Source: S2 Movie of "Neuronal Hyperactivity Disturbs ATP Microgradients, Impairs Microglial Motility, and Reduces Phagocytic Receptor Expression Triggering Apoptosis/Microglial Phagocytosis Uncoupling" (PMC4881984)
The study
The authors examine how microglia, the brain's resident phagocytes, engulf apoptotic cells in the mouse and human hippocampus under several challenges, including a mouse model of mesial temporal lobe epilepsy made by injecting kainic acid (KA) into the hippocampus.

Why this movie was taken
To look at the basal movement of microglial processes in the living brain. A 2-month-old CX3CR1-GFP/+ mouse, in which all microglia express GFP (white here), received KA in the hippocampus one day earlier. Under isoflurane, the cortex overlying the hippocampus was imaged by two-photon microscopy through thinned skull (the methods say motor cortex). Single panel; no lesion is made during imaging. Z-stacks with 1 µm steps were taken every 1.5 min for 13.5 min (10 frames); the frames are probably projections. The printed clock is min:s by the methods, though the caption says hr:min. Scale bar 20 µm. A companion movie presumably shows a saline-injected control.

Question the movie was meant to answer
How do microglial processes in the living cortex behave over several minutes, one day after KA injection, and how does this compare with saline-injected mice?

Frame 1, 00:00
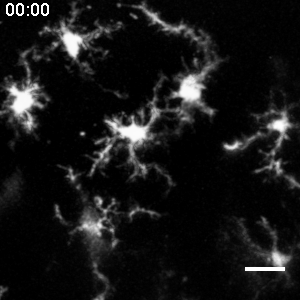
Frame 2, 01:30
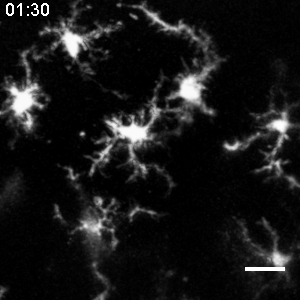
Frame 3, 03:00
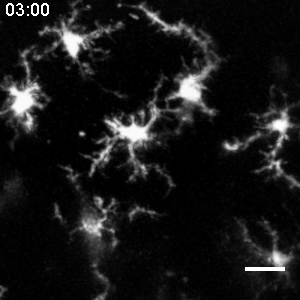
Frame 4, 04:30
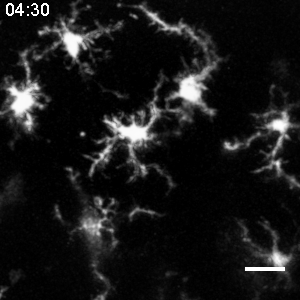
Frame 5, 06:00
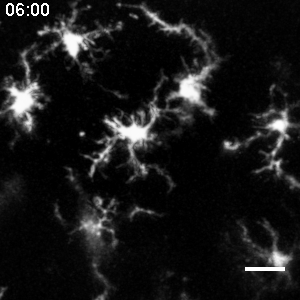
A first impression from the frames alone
Process ending coils inward into a GFP-filled knob while its stalk thins. Seen: the ending starts as an open hook. From about 04:30 its far end folds inward, by 10:30 it is a bright rounded knob about 3-4 µm across, and at 12:00-13:30 it sits within a dimmer partial rim. The stalk dims by about 40%, while total GFP in the ending hardly changes (notes). The change runs one way for about 9 min, unlike the flickering fine twigs. Established: microglia can phagocytose with terminal branch pouches, leaving the soma in place. Inference: cytoplasm may be moving into a coiling tip that closes on a small unlabelled or already degraded target. Alternatively the tip coils without cargo, or the knob and stalk are about to separate, which would shed a microglial fragment. The filled core argues against a fresh engulfed cell.

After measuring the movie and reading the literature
A microglial process tip curls into a knob
In the living cortex of a mouse one day after a seizure-inducing injection, the hooked tip of one microglial arm appears to curl round over about 13 minutes and gather into a bright knob while the arm leading to it fades, but nothing shows that it swallowed anything.

The reader described a hooked microglial ending that folds into a bright knob while its stalk fades. The pixels confirm it in one ending of one cell. No test of cause was possible: there are no single planes, no cargo label, and the movie stops before any outcome.

What is seen. The image is steady to 0.1 px and the ending is unsaturated. The knob rises from 55 to 184 while the base of the hook falls from 171 to 88. Brightness fills successive sectors round a small dark hole in order, in all nine placements of the measuring centre, though only three allowed all four sectors to be timed. Ordered filling is what curling predicts.

Total signal in the ending is flat, and the knob's gain about equals the loss elsewhere in it. The stalk loses half its signal, which does not reappear in the knob, so stalk-to-tip transfer is unsupported. The stalk fades without broadening and a bridge persists in the last frame, arguing against simple defocus and completed shedding.

What goes against this reading. Ending plus stalk loses 22%, the lower-left cell fades, and the tail of the same cell broadens slightly. There is no field-wide gradient, but a local turn in depth remains a real rival.

Was anything eaten? The hole darkens and is partly wrapped, which is compatible with an unlabelled target, but the knob is solid and beside it. A second tip, in another cell, becomes a bright knob over the same minutes without a visible hook. Of 77 counted tips, two pass the test for strong steady gain, against one of 105 in the saline movie, so no link with kainic acid can be drawn. In KA cortex about 12% of apoptotic cells are engulfed; in fixed dentate gyrus a semi-engulfed cell is shown (Fig 3F).

The coil did not recur in the one other movie, where dark-centred loops are more frequent but those inspected reshape or open.

The paper plots this change unremarked: Fig 7E shows a magenta dot on a cyan hook. The nearest paper opened reports claw-like cups lasting 5.6-8.5 min in spinal cord slices (PMC7250868); self-engulfment is known from electron microscopy (PMC5964317). What remains is a stepwise record of one ending, most likely tip remodelling of a known kind. Cargo-free rolling up is possible but untested.

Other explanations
1. Engulfment of a small unlabelled target by the tip (about 20%). For: the ending wraps a dark hole about 2-3 µm wide that darkens from 101 to 44; apoptotic cells are about 10,000 per mm3 in KA cortex (S2 Fig); terminal-branch engulfment is shown in this paper, including a semi-engulfed cell at a process end (Fig 3F). Against: the knob is solid and beside the hole, not a rim round it; only about 12% of apoptotic cells in KA cortex are engulfed. Test needed: cargo label. Cannot be run.
2. Change of depth in a projection (about 22%): part of the process turns into or out of the stack or overlaps itself. For: ending plus stalk loses 22%; the lower-left cell fades by 0.2-0.4 log2; the tail of the same cell broadens. Against: no field-wide gradient (plane fit R2 0.03; predicted -0.01, observed +1.24 at the knob); stalk width unchanged while its peak falls 42%; ordered filling. Test needed: single planes. Cannot be run.
3. Imminent shedding (about 2%). For: near stalk -73%. Against: the bridge persists at about four times the background control.
4. Bleaching, saturation or repeated frames (about 1%): whole-field mean rises slightly, ending unsaturated, frames differ.

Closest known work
Nearest, PMC7250868 (opened in passages): two-photon imaging of spinal cord slices; claw-like phagocytic cups on microglial processes, 5.6 min (control) or 8.5 min (activated); phagosomes move toward the soma. Same: claw-like ending, minutes scale. Differs: slices, axotomy, and cups retract; no coil into a solid knob in the passages read. Left as new: the stepwise record of one hook becoming a terminal knob in living cortex.
PMC5964317 (opened in passages): electron microscopy; microglial self-engulfment in 9 of 20 structures being engulfed. Same: microglial material wrapped by the same cell. Differs: fixed developing hippocampus, no time course; engulfed neuronal material there is far smaller, about 0.25 µm.
PMC5237828 (opened in passages): process convergence after KA seizures; cites bulbous contacts. Differs: several processes converge.
PMC4881984 (source, opened): terminal-branch engulfment in fixed tissue.
PMC4553390 (search result only, not opened): zebrafish microglia engulfing dying neurons live.

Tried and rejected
Field-wide tilt: gains seemed concentrated above and losses below, but a plane fit explains 3%. Local depth change stays open.
Defocus of the stalk: width unchanged while its peak falls; but the tail of the same cell broadens slightly, so focus is not perfectly stable.
Separation: bridge still above background in frame 10.
Transfer of stalk GFP into the knob: not supported, as the ending's total is flat while the stalk loses half.
Common cause of the two knobs: totals correlate 0.99 because both rise, but steps only 0.34 (nine steps).
Uniqueness of the gain: the second knob gains more, 201 versus 191, and one saline tip also passes the same test.
Front order: robust to 1 px centre shifts, but four placements lacked a measurable first sector and four a measurable last one.

